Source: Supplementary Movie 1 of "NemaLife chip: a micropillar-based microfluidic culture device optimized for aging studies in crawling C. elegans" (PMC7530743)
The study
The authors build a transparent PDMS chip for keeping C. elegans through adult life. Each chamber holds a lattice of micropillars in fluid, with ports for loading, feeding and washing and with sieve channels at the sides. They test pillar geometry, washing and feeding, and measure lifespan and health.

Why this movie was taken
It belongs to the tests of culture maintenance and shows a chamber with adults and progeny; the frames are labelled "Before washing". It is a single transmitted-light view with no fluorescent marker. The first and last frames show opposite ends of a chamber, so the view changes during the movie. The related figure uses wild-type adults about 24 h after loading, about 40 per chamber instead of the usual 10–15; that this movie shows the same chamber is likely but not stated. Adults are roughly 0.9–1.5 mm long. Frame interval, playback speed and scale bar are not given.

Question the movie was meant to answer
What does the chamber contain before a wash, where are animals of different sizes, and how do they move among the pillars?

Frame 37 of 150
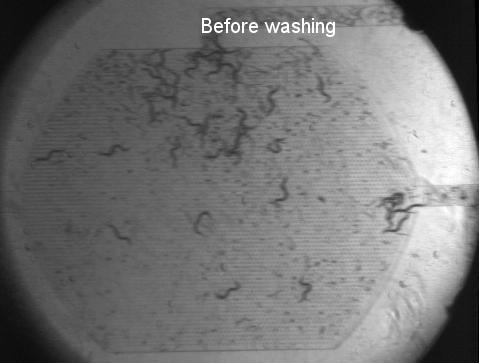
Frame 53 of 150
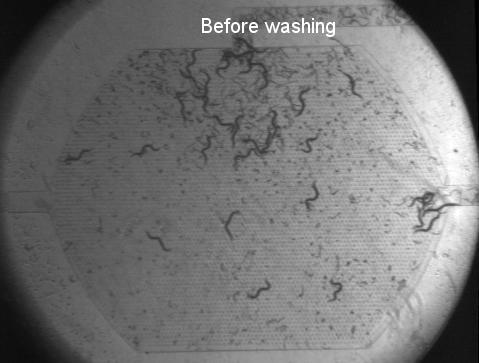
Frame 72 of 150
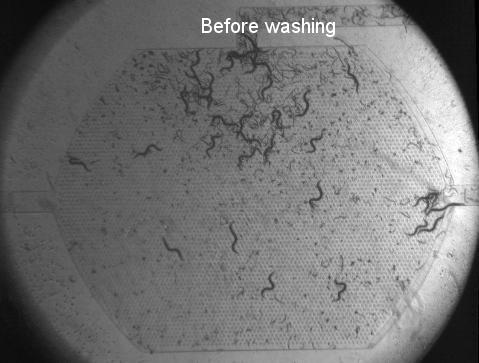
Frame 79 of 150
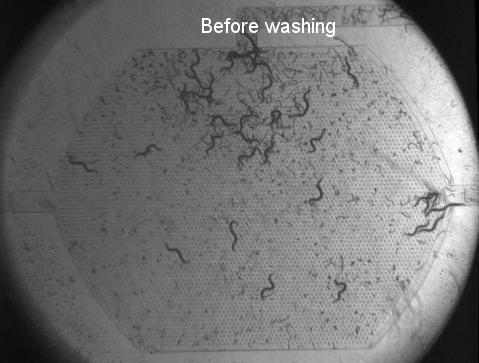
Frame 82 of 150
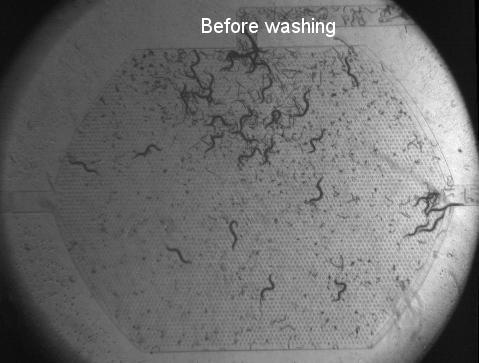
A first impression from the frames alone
Adults form a broken ring around a larva-filled patch, then the ring loosens. Seen: around frames 43-64 the thick adults lie mostly along a rough arc or ring, while its interior holds fine larvae and few adults. By frames 73-90 bodies separate, and the outline is more a network than a ring. Known: aggregating C. elegans strains gather at the thick border of a bacterial lawn, whereas the standard wild-type strain is mostly solitary on food. Inference: the ring could trace the edge of a food deposit or an oxygen or carbon dioxide gradient, since dense worms and bacteria consume oxygen. It could also be chance geometry at about 40 adults per chamber. The earlier notes describe a shared zone but do not explain why adults lie around it rather than throughout it.

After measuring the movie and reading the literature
Worm ring not clearly more than chance
In one crowded culture chamber about a dozen adult worms outline a gap that holds only larvae, but the gap is no bigger than random placement gives, tests of the ring's shape give mixed answers, and the outline does not loosen when the first reader said it did.

What cannot be tested comes first. Nothing in this movie shows food, oxygen or carbon dioxide, and there is one chamber, so no cause can be established. The question left is whether the adults form a ring at all.

The gap is real. It sits beside the opening at the top of the lattice, which matches the worm-loading channel in Figure 1b. Larvae cross it and almost no adult lies in its centre; it keeps its place in all 15 frames sampled from 1 to 96. The first reader's timing does not hold. The gap is widest in frame 1, adults barely move (77% of adult pixels at frame 57 are within three pixels of frame 1), and the outline is most closed in frames 57-81, overlapping the span in which it was said to loosen. Larvae are not confined to it: the core is no more active than the rest of the larva-rich area.

Is it more than chance? The answers are mixed. Empty circles as large as the gap arise from random placement in every test, 0 of 44 beyond chance, though that test misses scattered rings of 40 pixels or less. A score for adults closing round an empty core of 18 pixels beats chance in 5 of 8 frames, and across three radii in 10 of 36 tests. The score was devised after seeing the ring, and the favoured radius shifts from 22 pixels in frame 1 to 18 later.

Do adults trace the edge of the larva-rich area? In frames 57, 76 and 101, no: 0 of 18 tests, with a test that finds half the worms planted on an edge in 93-100% of trials. In frames 1 and 21 they do in 5 of 6 tests, falling to 0 of 6 once the bundle at the opening is left out; those frames are dim and partly cropped.

Movie S2 shows similar crowding and no ring: 0 of 5 frames, 0 of 12 further tests. Figure 3a shows a bundle at an opening and no ring. I found no mention of a ring in the passages read or the supplement.

My reading, about 70% likely, is one crowded area with a gap between slow, touching bodies. The nearest paper opened, PMC6522220, has forty wild-type worms clustering briefly on food. Only an unreplicated shape is left as new.

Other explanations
(a) Adults border a food deposit or gas gradient (about 0.12). For: edge excess in 5 of 6 tests on frames 1 and 21. Against: it goes below significance without the bundle at the opening, those frames are dim, partly cropped at the left and use a patch mapped from later frames, and it is absent in 47-101. Neither food nor gas is imaged. In the feeding measurement food is pushed through as a suspension, not a lawn (Methods).
(b) Adults avoid a larva-rich or depleted core (about 0.08). For: larvae drive adults off food in PMC5579267. Against: the core is no richer in moving larvae than the rest of the patch.
(c) Body contact, crowding at the opening or snagging on pillars makes compartments (about 0.10). For: touching bodies and a bundle at the opening. Against: S2 shows none; the chamber is fully filled with fluid, so surface tension between worms should be absent (inference).
(d) Imaging artefact: rejected for the gap, which keeps its chamber position across stage moves; motion-blurred frames 26-38 and 102-117 left out of the tests.

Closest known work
Nearest: PMC6522220 (passages opened): forty N2 on food aggregate transiently, then disperse; npr-1 worms cluster. Same: number of worms, clustering. Differs: agar lawn, no ring of adults round larvae.
PMC7202895 (opened): thousands of N2 accumulate round a lawn with oxygen depletion; food and oxygen measured.
PMC6379388 (opened): worm networks with empty compartments; far more worms, on moist surfaces.
PMC13252393 (opened): networks and unvisited holes, thousands of worms.
PMC5579267 (opened): larvae raise adult food-leaving; events, not geometry.
PMC3937155 (abstract only): npr-1 variation, dispersal against edge aggregation.
Left as new: only an unreplicated adult-free gap in a pillar chamber.

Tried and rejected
Not possible here: imaging food or oxygen, npr-1 animals, 10 against 40 adults, replicate chambers before washing. Local brightness as a food map: rejected, lamp gradient and field division dominate. Persistent dark dots (0.66 per 1,000 px in the gap, 0.66-5.26 elsewhere): unusable, moving larvae hide dots. Empty 18-px core of 0-2 px against 31-46 by chance: descriptive only, centre chosen after seeing the data. Empty-circle test: blind to scattered rings of 40 px or less. One script failed on syntax, rerun as a check. Frame interval unknown, so no speeds.

